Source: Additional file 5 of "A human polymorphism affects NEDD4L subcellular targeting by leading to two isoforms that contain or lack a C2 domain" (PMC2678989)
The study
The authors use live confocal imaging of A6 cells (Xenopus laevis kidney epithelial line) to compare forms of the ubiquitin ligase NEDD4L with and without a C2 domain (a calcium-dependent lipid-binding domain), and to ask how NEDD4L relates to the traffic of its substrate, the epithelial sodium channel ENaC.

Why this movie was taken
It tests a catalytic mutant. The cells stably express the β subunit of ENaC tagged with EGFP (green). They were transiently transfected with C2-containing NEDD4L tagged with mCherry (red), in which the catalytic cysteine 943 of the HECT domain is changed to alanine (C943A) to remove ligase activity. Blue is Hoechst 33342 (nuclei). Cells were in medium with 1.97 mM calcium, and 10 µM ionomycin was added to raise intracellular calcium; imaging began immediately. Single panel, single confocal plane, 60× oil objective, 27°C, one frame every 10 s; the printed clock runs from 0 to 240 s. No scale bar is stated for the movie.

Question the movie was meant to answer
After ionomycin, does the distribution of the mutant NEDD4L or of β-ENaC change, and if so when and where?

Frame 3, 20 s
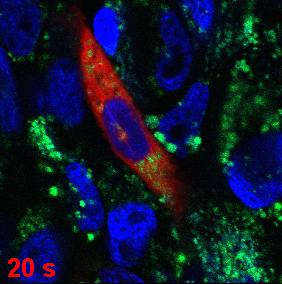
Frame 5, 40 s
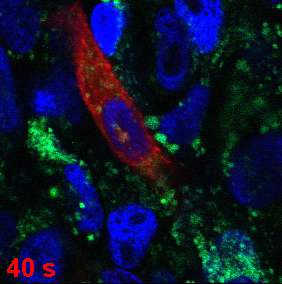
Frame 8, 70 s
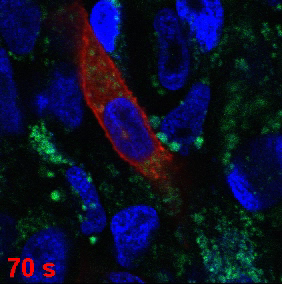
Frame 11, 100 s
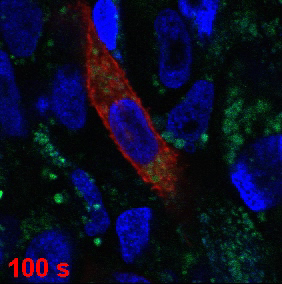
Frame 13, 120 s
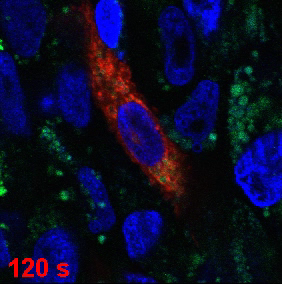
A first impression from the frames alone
Two-step recruitment: plasma membrane first, internal membranes more than a minute later. Seen: no rim at 20 s, a rim from 30-40 s that is clear by 70-100 s, and internal patches only from 110-120 s. Planes near-matched by nuclear profiles (20 s with 80-90 s; 0 s with 140 s) support both steps as real redistribution. Known: C2 domains bind acidic lipids in calcium. Inference: the delay could reflect calcium reaching organelles later, phosphatidylserine or phosphoinositides becoming exposed on internal membranes, or endocytosis of ligase-coated plasma membrane. The patches do not visibly travel inward from the rim, but 10 s sampling and drift could miss this.

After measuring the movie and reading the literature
Calcium sends ligase to surface, then inner vesicles
In one cell, after a calcium rise, an inactive form of the ubiquitin ligase NEDD4L coats the outer membrane first and gathers on internal vesicles later, as the source paper already reports; how long the wait is cannot be trusted because the focus drifted.

What is missing first: nothing here locks focus, images in 3D, reports calcium or lipids, or blocks endocytosis. The order can be judged in one mutant cell; the cause cannot.

NEDD4L carries a C2 domain that binds membranes when calcium rises. The first reader saw the inactive mutant reach the plasma membrane first and internal membranes more than a minute later.

In the upper pole this is what happens. Red rises smoothly from the edge at 0-30 s; a rim emerges at 40-50 s and is clear by 60-90 s (half-rise 48 s). Between 100 and 130 s bright foci appear, with the 98th percentile climbing from 118 to 207 grey levels and red around green ENaC vesicles going from 1.10 to 1.61 times other cytoplasm (half-rise 107-108 s). Those vesicles were already in the plane, so their absence is not the reason.

The lower pole speaks against a clean two-step. Red around its vesicles rises from 0.79 to 1.09 by 20 s and 1.38 by 70 s, drops, and rises again at 110-130 s. The early rise coincides with a focus change, so it may be blur, surface or true internal binding. Neighbouring nuclei show that focus shifts at both steps, and the planes called near-matched correlate only 0.78-0.84. Total red in plane rises at 120 s.

In the wild-type movie at about 2.4 s per frame, rim and internal texture begin together near 17-21 s and reach half-rise at 26 and 34 s. The order holds by about 8 s; the minute does not. The 30 s movie cannot decide. So the order appears in 1 of 2 other movies and the long lag in none.

The best reading is C2-driven binding to two membrane sets, plasma membrane first. Why the second is later is inference. Weaker or later calcium-driven binding at organelles fits the overlapping onsets. Lipid loss at the plasma membrane has a precedent in Smurf1 C2 under ionomycin, but the rim here recovers by 150-160 s and PKC-alpha C2 stays at the plasma membrane at 90 s (Fig 3). Endocytosis lacks visible inward movement and transferrin overlap.

The source paper states this sequence for this very cell (Fig 5K-M), shows it in 2 further cells including the C2 domain alone (Fig 4), and draws it (Fig 6). Nothing of the order is new. A longer lag for the mutant remains possible but rests on one drifting cell against one.

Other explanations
1. Focus drift creates or stretches the order. For: correlation falls at both steps, in-plane red rises, lower pole early rise. Against: upper-pole vesicles in plane before the step; Fig 4 and File 4 in other cells. About 15% as whole cause in this cell, about 60% that it distorts the lag. 2. Later or higher calcium at organelles, or lower affinity of internal membranes. For: short lag with overlapping onsets in File 4. No calcium signal recorded. About 35% among mechanisms. 3. Endocytosis of coated plasma membrane. For: edge dips as patches rise. Against: no inward movement seen at 10 s sampling; dip reverses; internal onset overlaps rim onset in File 4; no overlap with transferrin (wild type, still). About 15%. 4. Patches are surface ruffles cut by the plane. For: ragged bulging upper edge at 120-130 s, surface-like streaks in File 4 at 21-33 s. Against: rings around green vesicles by 140-160 s. About 10%. 5. Lost ligase activity delays step 2: 1 mutant against 1 wild-type movie; about 7%.

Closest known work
PMC2678989 (source, opened): same cell, same sequence, in text, figure and scheme; nothing of the order is left as new, only an unquantified lag. Nearest other paper: PMC7072158 (Smurf1 C2, opened at matching passages): a Nedd4-family C2 domain at plasma membrane and internal anionic sites; ionomycin removes it from the plasma membrane and leaves internal staining; differs in being calcium-independent and membrane-bound at rest. PMC1327671 (copine A, opened at matching passages): a C2 protein transiently on plasma membrane and vacuoles in Dictyostelium; seconds-long, no fixed order given in the passages read. PMC11612235 (Nedd4L and FCHO2; search opening read, word search for ionomycin and Ca2+ gave no match): recruitment by membrane curvature.

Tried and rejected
Nucleus area as a focus gauge: unstable in the expressing cell; replaced by neighbour-nuclei correlation, which neighbours' own movement can also lower. Vesicle-poor planes as the reason for missing early patches: rejected for the upper pole, not for the lower. Rim loss as proof of transfer inward: rejected, the rim ratio recovers by 150-160 s. Mutant-specific delay: not claimable at n = 1 each.

